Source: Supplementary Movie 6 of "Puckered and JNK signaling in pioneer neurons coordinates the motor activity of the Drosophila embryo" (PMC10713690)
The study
The authors change JNK signalling in small sets of early-born pioneer neurons of the Drosophila embryo and examine the structure of the ventral nerve cord, the properties of the neurons and the embryo's muscle movements.

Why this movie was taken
It tests the timing of JNK activation. HepCA, a constitutively active JNK kinase that switches the pathway on, is expressed with RN2-Gal4 (aCC, pCC and RP2 neurons), and temperature shifts between 18 and 29 °C favour expression in one time window. Two live embryos of equivalent pre-hatching age are stacked: top, HepCA (13), apparently the early window (stages 10-13); bottom, HepCA (16), apparently the late window (stages 13-16). Green is presumably GFP driven in the RN2 neurons; other green areas are not identified. Grey appears to be transmitted light. Methods state 200 ms per frame for 500 frames; the printed clock, labelled sec, runs from 00:00 to 46:20, probably 46.2 s. Scale bar 50 µm.

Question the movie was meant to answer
How does each embryo move over the recording, and do the two differ?

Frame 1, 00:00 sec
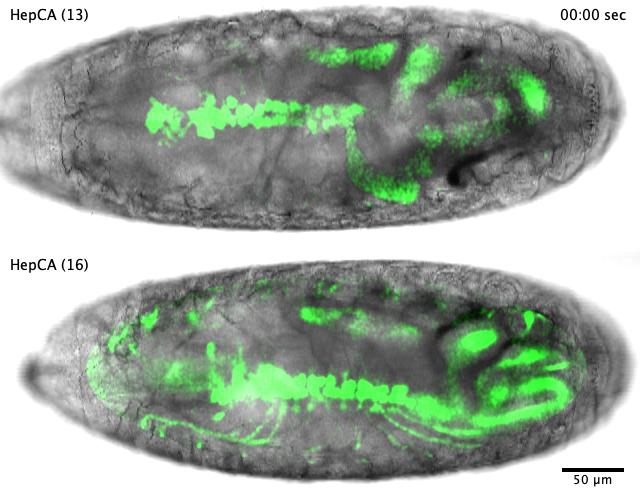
The system is the motor circuit of the late Drosophila embryo: the ventral nerve cord, its motor axons and the body-wall muscles. In each segment, aCC and RP2 are motor neurons that drive dorsal muscles, while pCC is an interneuron. From other work, embryonic movement begins as isolated muscle twitches and matures into coordinated waves of contraction travelling along the body as the central circuit takes control. The experiment asks whether forcing JNK signalling in these few early-born neurons disturbs that output, and whether an early pulse matters more than a late one.

Both embryos are well advanced, with a looped gut in the posterior half and a cord that has withdrawn from the tail. GFP marks the repeated clusters of RN2 neurons along the cord. In HepCA (16), labelled nerves also run from the cord toward the body wall, so at least some motor axons have grown out. Their absence from view in HepCA (13) may simply reflect its different orientation and focal plane, which also makes comparing cord lengths unsafe. The posterior signal follows the gut loops, and is probably autofluorescence or expression outside the neurons. GFP reports position, not firing, and a single frame cannot reveal movement, so displacement of cord, gut and body wall will be the readout.

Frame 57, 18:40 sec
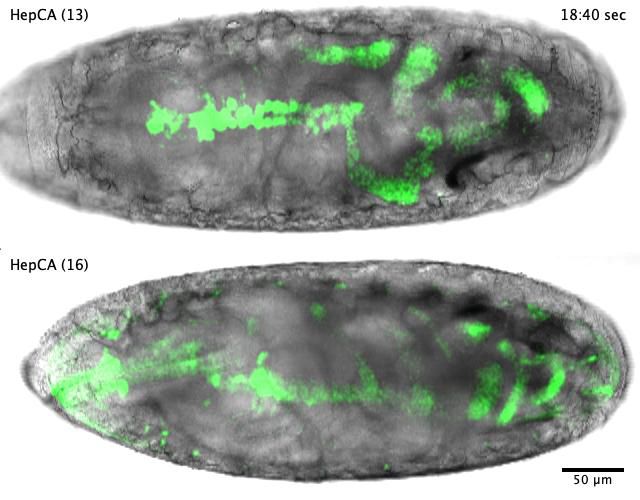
The two embryos now differ clearly: HepCA (16) is moving its whole body, while HepCA (13) stays almost in place. In HepCA (16), the hindmost gut loops swing from lengthwise to crosswise over the first 7 s or so while the cord remains sharp, so focus drift alone cannot explain their displacement. Over the next 4 s, labelled head tissue comes forward to the anterior pole while the cord and its labelled nerves leave the focal plane. The shell's edges sharpen at that moment and the cord shifts only about 7 µm sideways, so the image has mostly passed to another depth of the egg, with at most a slight roll. The cord's weaker GFP is therefore a change of position in depth, not of expression.

Body-wall muscles contracting across several segments probably squeeze the gut and push the animal forward inside its shell. A travelling wave is possible, but no segment-by-segment front can be followed.

In HepCA (13), the cord moves by about 1 µm; only the rear gut and nearby body wall shift slightly, perhaps from local twitches. This fits weaker coordinated output after early JNK activation, but it could also be a pause between bouts.

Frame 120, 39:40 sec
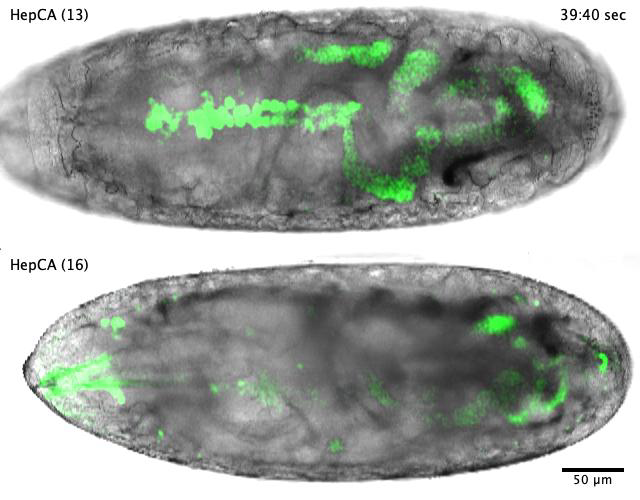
HepCA (16) goes on moving in bouts. After about 3 s of near stillness, its head bends to one side by 25:40 while the front of the cord is displaced toward the other. By 32:00 the head has swung back and pushed forward, and its dark, pointed tip, probably the mouth hooks, juts against the anterior pole and draws the shell into a small spike. It then draws back slightly and advances again. These reversals point to alternating contraction and relaxation of body-wall and head muscles rather than passive drift, though no travelling wave can be traced. The cord's GFP is dimmer at the end because the cord lies further out of focus, and the rear gut loops are displaced too.

HepCA (13) again stays in place. Its cord hardly moves, and only the body-wall folds and rear gut shift slightly, as weak local contractions might cause. Some 24 s without a bout is still compatible with a pause. Early JNK activation may leave the circuit less able to recruit muscles together, but one embryo per condition and no control cannot show that.

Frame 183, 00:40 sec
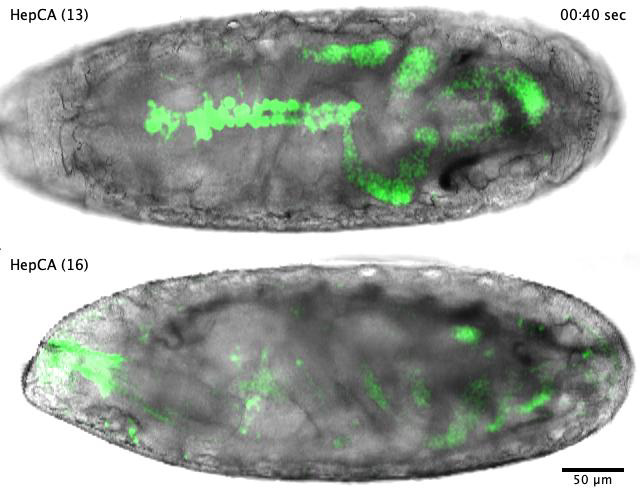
HepCA (16) now shortens, extends and sweeps its head repeatedly, and drives its mouthparts into the shell. By 46:40 the labelled head tissue has drawn back from the anterior pole, the front of the cord has come back toward focus, and the rear gut loops crowd toward the tail. By 50:00 the head has pushed forward and bent sideways, with the cord displaced to the opposite side. From about 51:40 to 53:20 it thrusts straight at the pole, and the dark pointed tip, probably the mouth hooks, tents the shell into a spike and seems to project past its outline. The head then pulls back and bends to the other side by 55:20, recentres by 58:00 and returns to its first bend by 00:40. Alternating lengthwise and one-sided muscle contraction would produce this, possibly including peristalsis, though no wavefront is resolved. The repeated jabs would serve to weaken or pierce the shell.

HepCA (13) keeps its cord in place, with only slight shifts of body-wall folds and rear gut.

The clock has wrapped at 60, advancing 20 per frame; at 200 ms per frame about 36 s have passed, and a long rest remains possible for HepCA (13).

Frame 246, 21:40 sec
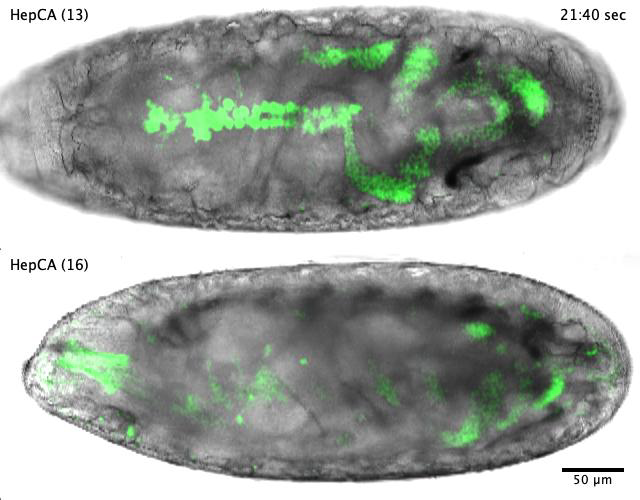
HepCA (16) runs through another retract, thrust and bend cycle after about 5 s of rest, so its circuit keeps starting bouts. During the rest the bent head eases back toward straight, and by 10:00 the labelled head tissue has drawn back abruptly. From about 13:20 to 16:20 it lengthens against the anterior pole and the dark pointed tip jabs there again, tenting the shell and at moments appearing beyond its outline. By 18:00 the head has pulled back sharply and tilted to one side, while the rear gut crowds toward the tail; by 21:40 it is nearly straight and moving forward again.

This sequence probably reflects body-wall shortening alternating with elongation, with separate strokes of the mouthparts. The forked head signal with its dark tip is probably the pharynx and mouth hooks, so its movement need not mean the whole body moved. Jabbing one spot repeatedly would suit an animal preparing to hatch, though a complete hole cannot be confirmed. Backward gut movement with head retraction would suit a wave, but no front is visible.

HepCA (13) keeps its cord fixed, with only small gut and body-wall shifts. Without a bout over about 49 s, low activity looks more consistent, but prolonged rest or poor health could also explain it.

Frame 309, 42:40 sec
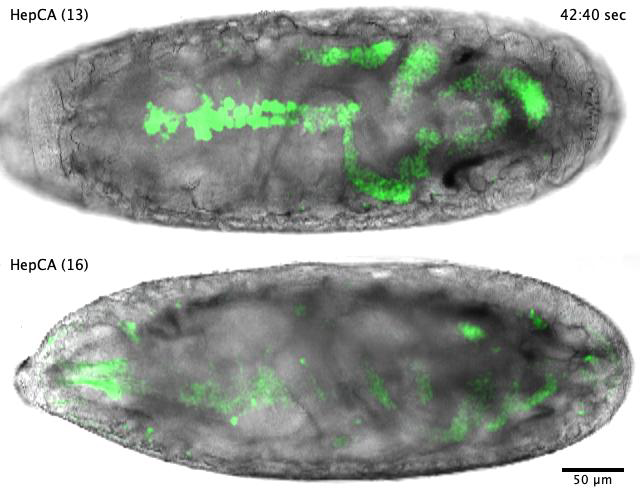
HepCA (16) finishes its forward thrust and then settles into its longest quiet spell since it began moving. Its head straightens and the anterior pole bulges outward by 25:20. The bulge persists to the end and lies where the mouthparts had been jabbing, so the shell is probably weakened there and yielding to internal pressure; a held body extension is the other possibility. Until 35:40 the head only adjusts slowly: the labelled pharynx region loses its front tip, through slight retraction or loss of focus, while its rear stays put. New labelled spots beside the head and a fainter rear gut loop suggest a small roll or change of depth. After that almost nothing moves.

HepCA (13) keeps its cord fixed, with only small shifts at the rear gut and body wall, extending its lack of a bout to about 62 s. HepCA (16) therefore rests too, so brief stillness alone is not a defect; the difference lies in how rarely, if ever, HepCA (13) breaks its rest.

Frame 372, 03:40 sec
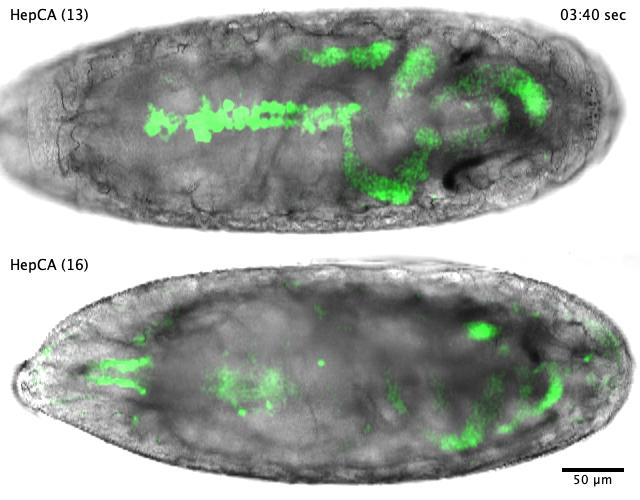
HepCA (16) ends its rest with another bout, so the quiet spell was a pause. After near stillness to 46:00, the head pushes forward and the pharynx region nears the anterior pole by 53:20, while the rear gut shifts little. By 56:40 the rear gut loops have swung abruptly toward the tail with the head still extended, and both largely hold until 00:00. By 03:40 the head has pulled back sharply, leaving a clear space at the pole, as the loops start to return forward.

Because head and gut move at different moments, simple whole-body shortening does not explain the bout. Different body regions probably contract in sequence, pushing fluid and gut ahead of them. This strengthens the case for a wave, but its direction cannot be read without a segmental front. The paired pharynx prongs and returning cord signal suggest a slight roll.

HepCA (13) still holds its cord in place with only small gut shifts, now about 74 s without a visible bout.

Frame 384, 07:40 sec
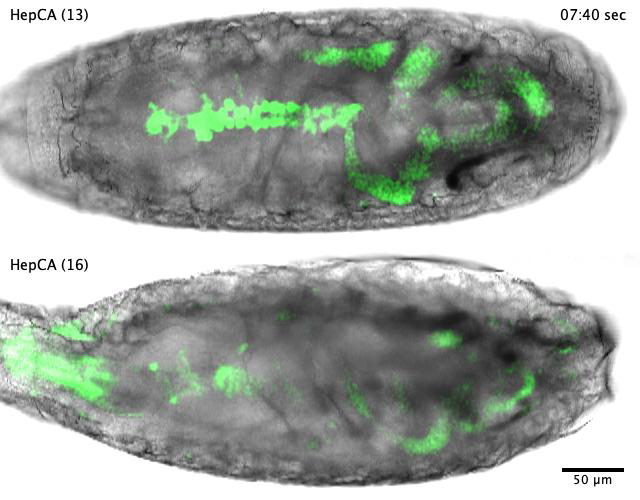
HepCA (16) is hatching: it breaks through the anterior end of its shell and drives its head out. The bulge at the pole, in the spot the mouthparts had been jabbing, swells into a clear rounded blister by 05:40, and the pharynx region surges forward into it by 06:20. By 07:00 the head has passed the old pole and begins to leave the imaged field, with the body narrowed behind it, probably where the opening grips it. By 07:40 the cord has moved forward about 45 µm and the gut has followed, while the posterior pole has caved in, as expected when the body leaves that end of the shell. Strong body-wall contraction probably pressurises the internal fluid and pushes the head through an opening the mouth hooks had helped to make, although no cut is resolved. The whole surge takes little over 1 s.

HepCA (13) remains in place, with only slight rear gut shifts. Late JNK activation therefore did not prevent hatching movements in this individual, whereas the early-activated embryo shows none yet.

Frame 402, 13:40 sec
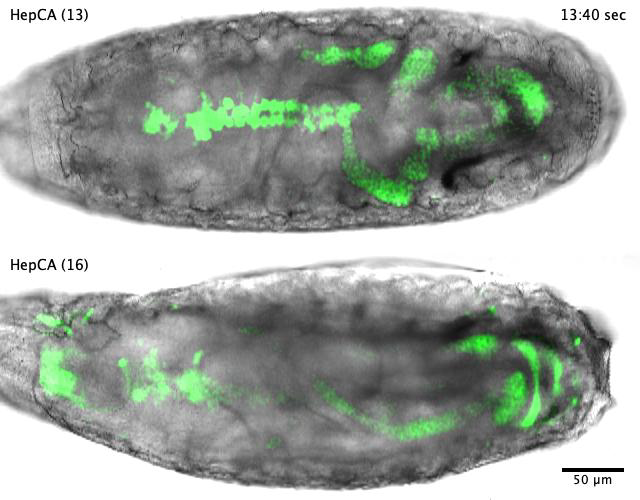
HepCA (16) keeps edging forward after its first thrust, so hatching has begun but is not complete. The cord never slips back: it gains about 10 µm in the first 0.8 s, then creeps on to a total of nearly 30 µm over 3.6 s. The front of the pharynx signal disappears in the first 0.4 s while its rear keeps its place, which probably reflects the mouthparts drawing in or leaving focus rather than recoil of the body. The body stays narrowed at the front, probably still gripped by the opening. In the last 0.8 s the cord makes a small extra advance while the rear gut is thrown the other way by about 40 µm, packing into tight crescents at the tail.

Opposite movement of cord and gut rules out simple sliding of the whole animal. Body-wall contraction further forward probably drives fluid and gut into a relaxed tail, though loops coming into focus may add to their new look. The posterior pole remains caved in.

HepCA (13) keeps its cord in place, with only small shifts in the rear gut and body wall.

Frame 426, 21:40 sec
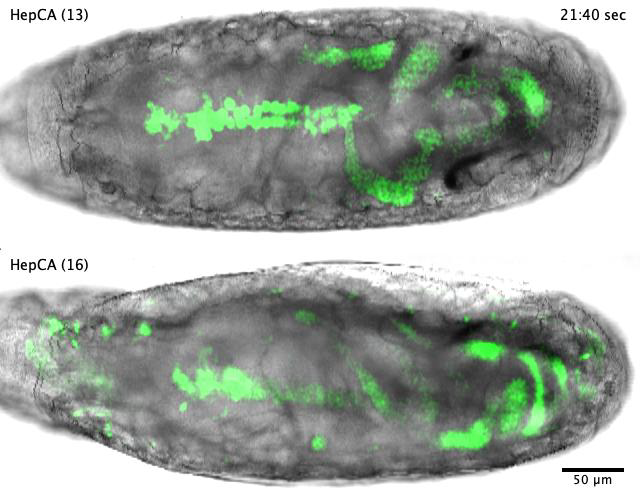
HepCA (16) slips back from its thrust and its tail refills, so this attempt at hatching has not freed it. The caved-in posterior pole flattens within about 1 s and is round again by about 16:40, while the cord starts to drift backward. After losing nearly 20 µm, the cord holds still for about 1 s until a quicker retreat over the last 0.6 s or so, leaving it about 35 µm behind its position at the start of the interval. The long gut loop gathers toward the tail.

Relaxing tail muscles probably let fluid and gut return as the anterior body shortens. The dent in the shell therefore followed the body's forward stroke and reverses with it. The front stays narrowed, so the opening may still grip it. At the end the pharynx signal breaks up and spots appear along the flanks, suggesting a roll or a focal change rather than lost GFP.

HepCA (13) keeps its cord fixed, with slight gut and head-fold shifts, now about 85 s without a bout.

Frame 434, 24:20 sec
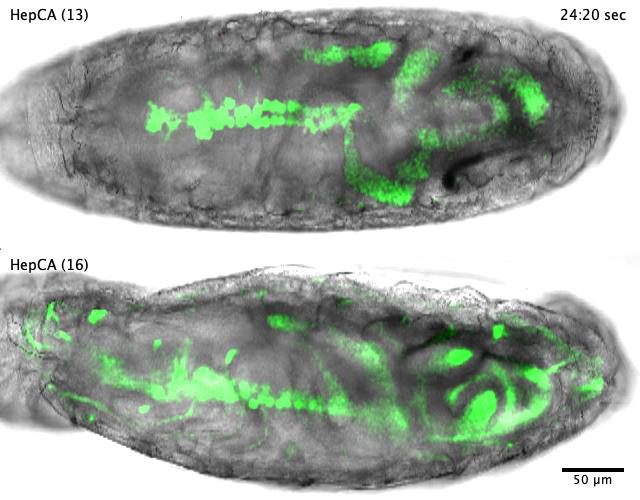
HepCA (16) starts another forward effort as its tail narrows. The cord stays nearly still for about 1 s, then advances some 25 µm in the last 0.6 s. The rear gut moves forward by a similar amount, while the tip of the tail hardly leaves its place. The rear body wall draws inward and buckles into scalloped folds along one flank, so that the tail tapers away from the rounded shell. Posterior body-wall muscles are probably narrowing those segments and pushing fluid and organs forward before the tail itself shortens. In larvae, forward crawling waves start at the tail (PMC3631234), so this could be one beginning, though its front cannot yet be followed.

The rear gut loops coil and tilt as the body shifts about 15 µm sideways. Individual RN2 cell bodies and fine labelled processes come back into focus along the cord as the image returns to its depth, supporting the view that GFP had dimmed through position rather than loss. The front stays narrowed, so hatching remains incomplete.

HepCA (13) again keeps its cord in place, with only slight gut and body-wall shifts.

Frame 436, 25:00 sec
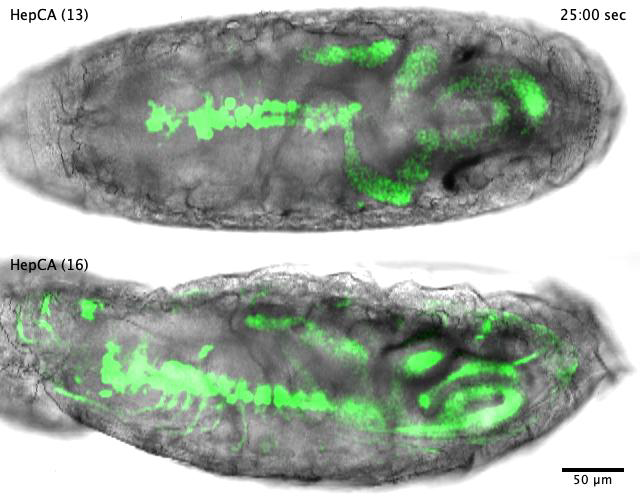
HepCA (16) turns the effort into a fast forward stroke. After about 0.2 s with only slight movement of the rear gut, the tail tissue moves forward about 25 µm in the next 0.2 s and the gut loops about 20 µm. Cord and nearby labelled cells advance about 20 µm over the interval, while labelled spots in the head move only about 8 µm, so the body is being compressed lengthwise from behind while the narrowed front resists. Folding of the flank now extends further forward than before, which would suit a tail-to-head contraction wave, although two time steps cannot give its speed.

As the tail leaves the posterior pole, the shell there collapses into a puckered point, probably drawn in by the sudden loss of volume. The gut loops flatten lengthwise, and a comb of segmentally repeated labelled nerves appears beside the anterior cord as that depth comes into focus, confirming that these motor axons reach toward the body wall.

HepCA (13) shows no comparable movement.

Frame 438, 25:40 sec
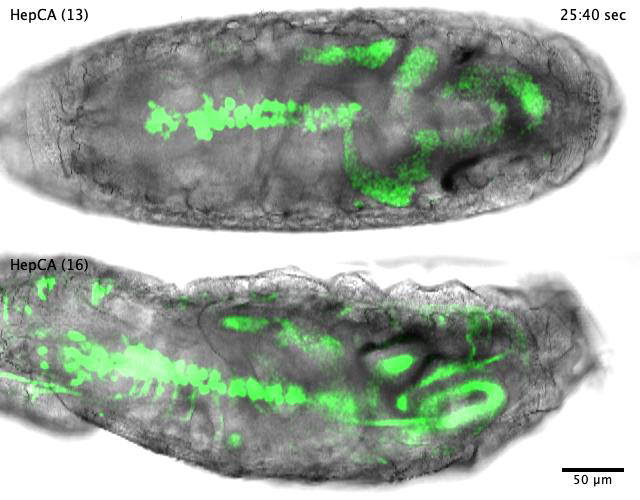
HepCA (16) turns the stroke into real progress out of its shell: in 0.4 s the cord slides forward a little over 20 µm, slowly in the first step and about twice as fast in the second, and its front reaches the narrowed region where the opening probably grips the body. The tail pulls away from the posterior pole first, by some 25 µm in the first step. The rear gut loops barely follow, then lurch forward in the second, together with the cord. Posterior muscles probably shorten the tail and push fluid ahead, with the gut and cord answering a fraction of a second later.

The emptied posterior shell crumples into a wide, blunt fold. The scalloped folds along the flank stay put while the organs slide past, so they probably belong at least partly to the collapsing shell, not only the body wall; at this moment they cannot mark a contraction wave. A fine branched process near the tail, probably a labelled nerve, comes into focus.

HepCA (13) keeps its cord in place.

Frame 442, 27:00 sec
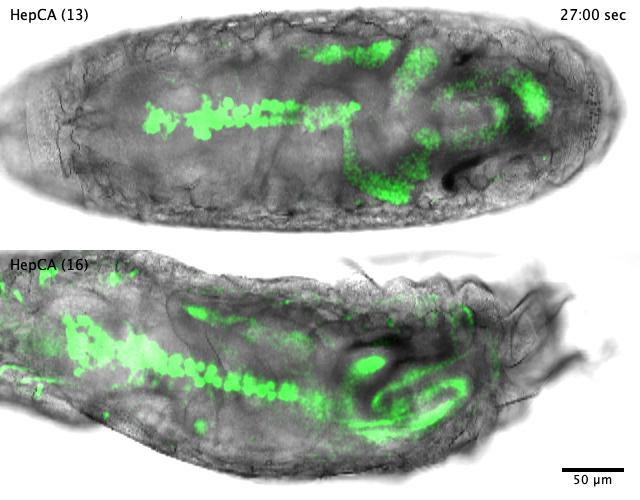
HepCA (16) keeps working its way out of the shell, and its tail now draws well clear of the shell's rear end. The rear gut loops move forward at roughly 30-40 µm per second, covering about 25 µm by 27:00. The tail advances by a similar distance, and a more anterior gut region and a lone labelled spot beside the cord keep pace, so most of the posterior body is being carried forward together. The emptied posterior shell crumples into a thin, pointed sleeve behind the rounded tail.

The cord advances only about 5 µm, almost all of it at the start. Its attachments probably let it lag, although a change of depth also alters which cells are in focus: the front of the cord broadens, while the comb of nerves beside it disappears. Flank folds smooth out ahead and gather beside the tail. They could be shell wrinkling around the departing body or shortening segments, so they cannot establish a contraction wave.

HepCA (13) still shows no bout.

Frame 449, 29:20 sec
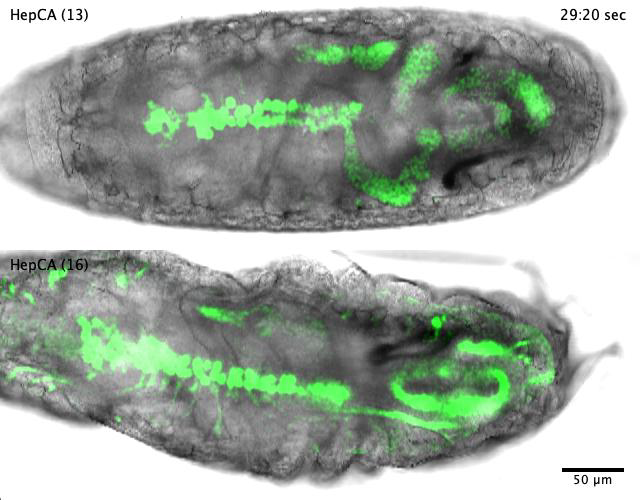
HepCA (16) ends its forward stroke and its tail springs back into the shell. The tail holds nearly still for about 0.6 s while a labelled, nerve-like strand stretches from it. Within roughly the next 0.4 s, the tail lengthens by some 45-50 µm and refills the crumpled sleeve, carrying the gut loops back and opening them out. The cord slips back less than 10 µm.

Posterior muscles probably relax and let fluid and gut return. Meanwhile, deep folds appear on the flank beside the rear gut and move forward toward mid-body, opposite to the gut. This is good evidence for a tail-to-head contraction wave, with segments ahead shortening as the tail relaxes, though some folding may be shell. Motor nerves beside the cord and long nerves running to the tail come into focus.

HepCA (13) keeps its cord in place, with slight gut shifts, now about 90 s without a visible bout.

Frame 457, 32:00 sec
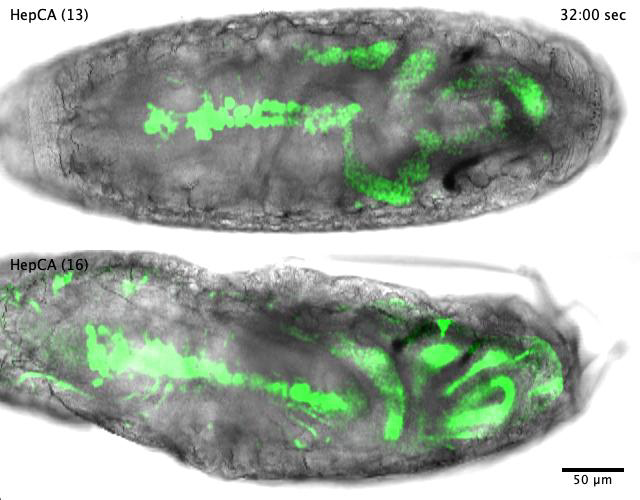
HepCA (16) lets its rear body relax after the stroke, while the folding passes forward along the flanks and becomes shallower. Deep folds leave mid-body in the first second and reach the level of the cord by 32:00, travelling at roughly 60-70 µm per second; behind them the flank is nearly smooth. Movement opposite to the earlier gut recoil, along a flank that smooths behind it, is what a tail-to-head contraction wave should produce, with segments lengthening once it has passed. A refilling shell could lose its wrinkles too, but would not obviously send them forward.

Meanwhile the tail stays almost still, and the long rear gut loop buckles into crosswise loops. Relaxed segments probably widen and leave room for the gut to rearrange. Between 31:00 and 31:40 another gut limb enters the gap behind the cord and the middle of the cord leaves focus, suggesting a roll or bend. Both ends of the cord stay nearly in place, so the animal gains no ground toward hatching. Fine motor nerves beside its rear end come into focus.

HepCA (13) shows only slight shifts of rear gut and tail body wall.

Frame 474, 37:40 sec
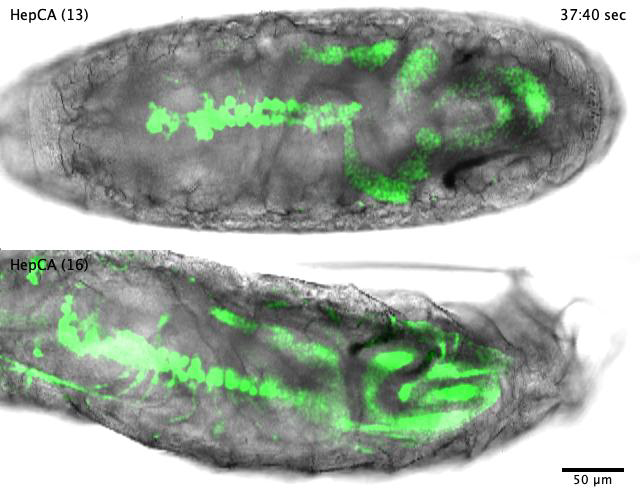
HepCA (16) makes another stroke after its pause, and this time the middle of the body leads and the tail follows. For about the first 1.2 s the tail and rear gut hold position while the front of the cord leaves focus and the last shallow fold runs out at the level of the anterior cord. The cord then comes back into view and shifts forward, and a lone labelled spot beside it gains speed. The rear gut joins at about 36:00, while the tail stays nearly still until after 36:40. In the last 0.6 s or so the tail advances about 45 µm and its flank creases, by which time the cord has gained nearly 50 µm and the rear gut about 40 µm.

Muscles further forward may first have lengthened or pulled the front, with posterior segments then shortening to catch up. Because the cord sets off just as the folding reaches the front, this advance probably completes the previous tail-to-head wave, and the tail's catch-up begins the next; no muscle label confirms it. The emptied shell puckers again, but earlier rebounds mean this gain may not last. Motor nerves reappear beside the cord.

HepCA (13) keeps its cord in place, with slight gut shifts, now about 95 s without a visible bout.

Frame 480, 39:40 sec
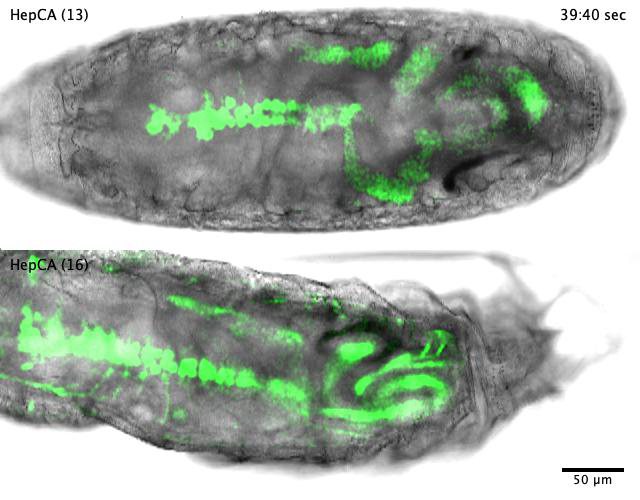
HepCA (16) holds the ground it has gained and pulls further out, without a rebound in this interval. The pointed tail draws in about 20 µm in the first 0.2 s and becomes blunt. For the next 0.8 s the tail and rear gut loops creep forward by some 10-15 µm while the cord glides on at roughly 20 µm per second. In the last 0.2 s the loops and tail step forward another 12-15 µm, curling the gut within a rounder tail.

Posterior muscles probably shorten the tail and keep it short, while segments around the cord lengthen or pull ahead. Over the interval the gut covers about 30 µm and the cord about 25 µm, so the body is moving forward nearly as a unit, in small steps rather than by one region leading. Friction where the opening grips the body may set that stepping. The shell folds into a ring behind the tail, which is not yet clear of it.

HepCA (13) keeps its cord in place, with slight gut shifts, now about 96 s without a visible bout.

